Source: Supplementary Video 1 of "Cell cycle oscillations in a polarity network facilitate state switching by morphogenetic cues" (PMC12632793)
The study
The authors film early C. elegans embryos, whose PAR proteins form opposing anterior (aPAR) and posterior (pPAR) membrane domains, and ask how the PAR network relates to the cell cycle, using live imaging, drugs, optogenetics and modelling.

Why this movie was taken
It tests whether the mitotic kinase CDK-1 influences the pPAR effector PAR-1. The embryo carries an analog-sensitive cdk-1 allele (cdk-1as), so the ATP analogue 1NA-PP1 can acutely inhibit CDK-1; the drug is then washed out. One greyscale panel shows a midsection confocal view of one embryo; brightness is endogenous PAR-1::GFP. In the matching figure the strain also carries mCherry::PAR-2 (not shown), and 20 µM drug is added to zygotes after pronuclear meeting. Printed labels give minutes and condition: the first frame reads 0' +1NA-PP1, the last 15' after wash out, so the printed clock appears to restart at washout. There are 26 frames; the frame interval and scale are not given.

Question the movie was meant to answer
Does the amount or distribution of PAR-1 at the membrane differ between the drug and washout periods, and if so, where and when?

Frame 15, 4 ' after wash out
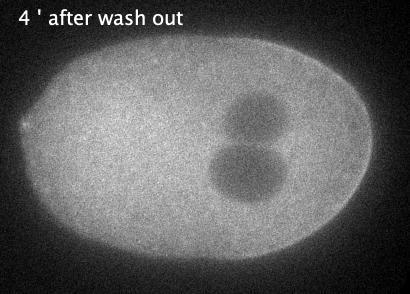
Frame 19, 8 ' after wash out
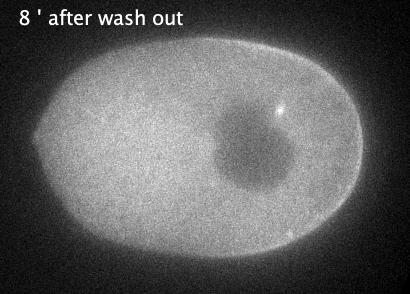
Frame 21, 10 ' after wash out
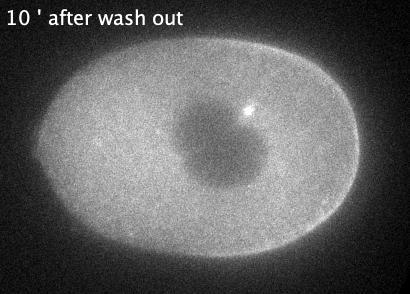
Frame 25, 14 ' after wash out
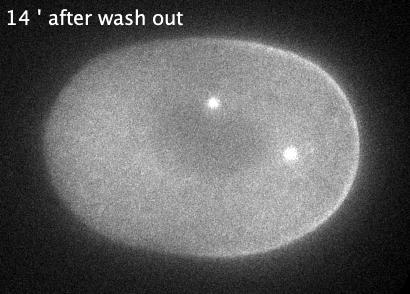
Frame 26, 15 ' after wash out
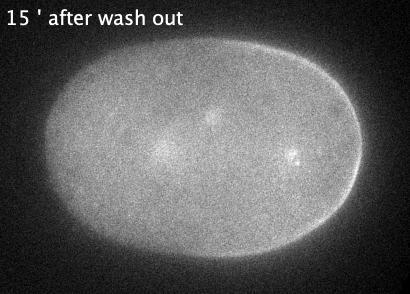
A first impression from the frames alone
Membrane PAR-1 returns several minutes before the nuclear envelope becomes permeable. Seen: the rim is clearly recovering by washout 5-8' while the pronuclei still exclude PAR-1 sharply to 13'. The nuclear deficit part-fills at 14' and is gone at 15'. Inference: PAR-1 loading may need less CDK-1 activity than envelope breakdown, or may respond to a cytoplasmic CDK-1 pool that reactivates first. Mixing with nuclear contents is not needed to start the recovery.

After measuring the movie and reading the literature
PAR-1 returns before the nuclear envelope opens
In one worm embryo filmed after a block of the mitotic kinase CDK-1 was washed out, the polarity protein PAR-1 began returning to the rear membrane about 9 to 11 minutes before the nuclei let PAR-1 in, the same order the source paper plots for embryos without that drug.

What cannot be tested comes first. There is no CDK-1 sensor, no graded dose, no small-molecule envelope marker and no second PAR-1 washout movie. The order of events rests on one embryo of one; its cause is untested.

PAR-1 is a kinase that marks the rear membrane of the worm zygote. Here a drug blocks CDK-1, PAR-1 leaves the membrane, and washout lets it return. The first reader saw the return begin while the pronuclei still excluded PAR-1. That is correct in this embryo.

The rear rim is absent in arrest (0.005±0.011 above cytoplasm), then 0.05 at 3', 0.11 at 5', 0.19 at 7' and 0.27 at 15', while the front stays flat. Nuclear PAR-1 stays near 0.66 of cytoplasm through 12', is 0.68 at 13', then 0.85 at 14' and equal at 15'. All 24 parameter settings place rim onset at 3-4', and a mask-free nuclear measure also jumps at 14'. A different rim method places onset later, at 5'. The lead is therefore about 9-11 minutes for onset and 5-8 for half-recovery.

Some measurements cut the other way. The rim dips after 7', when the outline jumps. The two methods disagree at 7' (0.20 against 0.59-0.70 of final). By 13' only 0.52-0.76 of the rise is complete, so the rest comes as the nuclei open. Mixing with nuclear contents is not needed to start recovery, but a contribution to its last part is not excluded.

The order is expected. Frame 1 already has a rim and closed nuclei. The paper says PAR-1 rises after chromosome condensation and peaks around envelope breakdown, and plots this in embryos without CDK-1 inhibition, though par-3(-); par-2(RNAi) zygotes are less clear. Its two example washout images have closed nuclei, with mean membrane PAR-1 back near starting levels. The plain reading is that the embryo resumes prophase: a graded membrane response, then a late, abrupt opening.

That PAR-1 needs less CDK-1 than breakdown is plausible but not shown. The same lag arises if breakdown simply has slower downstream steps, and worm pore disassembly is stepwise and PLK-1-dependent. Human cells offer a parallel for low-threshold early events. Nothing here speaks for a separate cytoplasmic CDK-1 pool. Neither of the two other movies opened can test the timing.

What is left as new is the minute-by-minute lag in one embryo. A steady intermediate dose would test the threshold idea.

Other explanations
These are not all exclusive of the best explanation.
(1) PAR-1 loading needs less CDK-1 than NEBD (the reader's idea). For: order fits. Against: same order expected without a threshold difference. Needs a graded-dose test, not available. About 30%.
(2) Similar CDK-1 need, but NEBD has slower downstream steps. For: pore disassembly is stepwise and PLK-1-dependent (PMC10355831). Against: not measured here. About 45%.
(3) A cytoplasmic CDK-1 pool reactivates first. No evidence for it here. About 10%.
(4) Envelopes leak small molecules earlier. PAR-1::GFP is large and cannot report this; bulk PAR-1 entry before 13' is excluded in this embryo. About 10%.
(5) Focus, section or display artefact makes the whole rim recovery. Against: flat anterior rim, no sharpness rise, agreement of two measures on order. About 3%; the dip after 7' may well be such an artefact.
(6) Nuclear mixing adds to the late rise at 14-15'. Not excluded; it cannot explain the earlier half or more of the recovery. About 15%.

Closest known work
Nearest: PMC12632793 (opened), the source itself. Same: PAR-1 rises before NEBD in the undrugged cycle; washout stills with closed nuclei and restored mean membrane PAR-1. Left as new: only the minute-by-minute washout lag in one embryo. PMC13170641 (opened, keyword passages): published version, same statements, reversible prophase arrest. PMC7265243 (opened, passages): human cells lacking B cyclins and ENSA/ARPP19 reach a prophase-like state without NEBD; authors infer a low Cdk1 threshold for early prophase substrates; no PAR-1. PMC10355831 (opened, passages): stepwise, PLK-1-dependent pore disassembly in the worm zygote; no PAR-1 seen in passages read. PMC6451319 (opened, passages): PAR-1::GFP zygotes at pronuclear meeting; no CDK-1 washout timing found.

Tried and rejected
Focus/display as the source of the whole recovery: rejected. Dependence on rim settings or nuclear mask: 24 of 24 settings and a mask-free disc keep the order. Early bulk PAR-1 entry: no trend at 0-12'. Biological meaning for the dip after 7': rejected, outline jump. CHIN-1 movie as replicate: nuclei not visible. media-4 as control: no PAR-1, no washout. A claim that all recovery precedes opening: rejected, a quarter to a half comes at 14-15'.

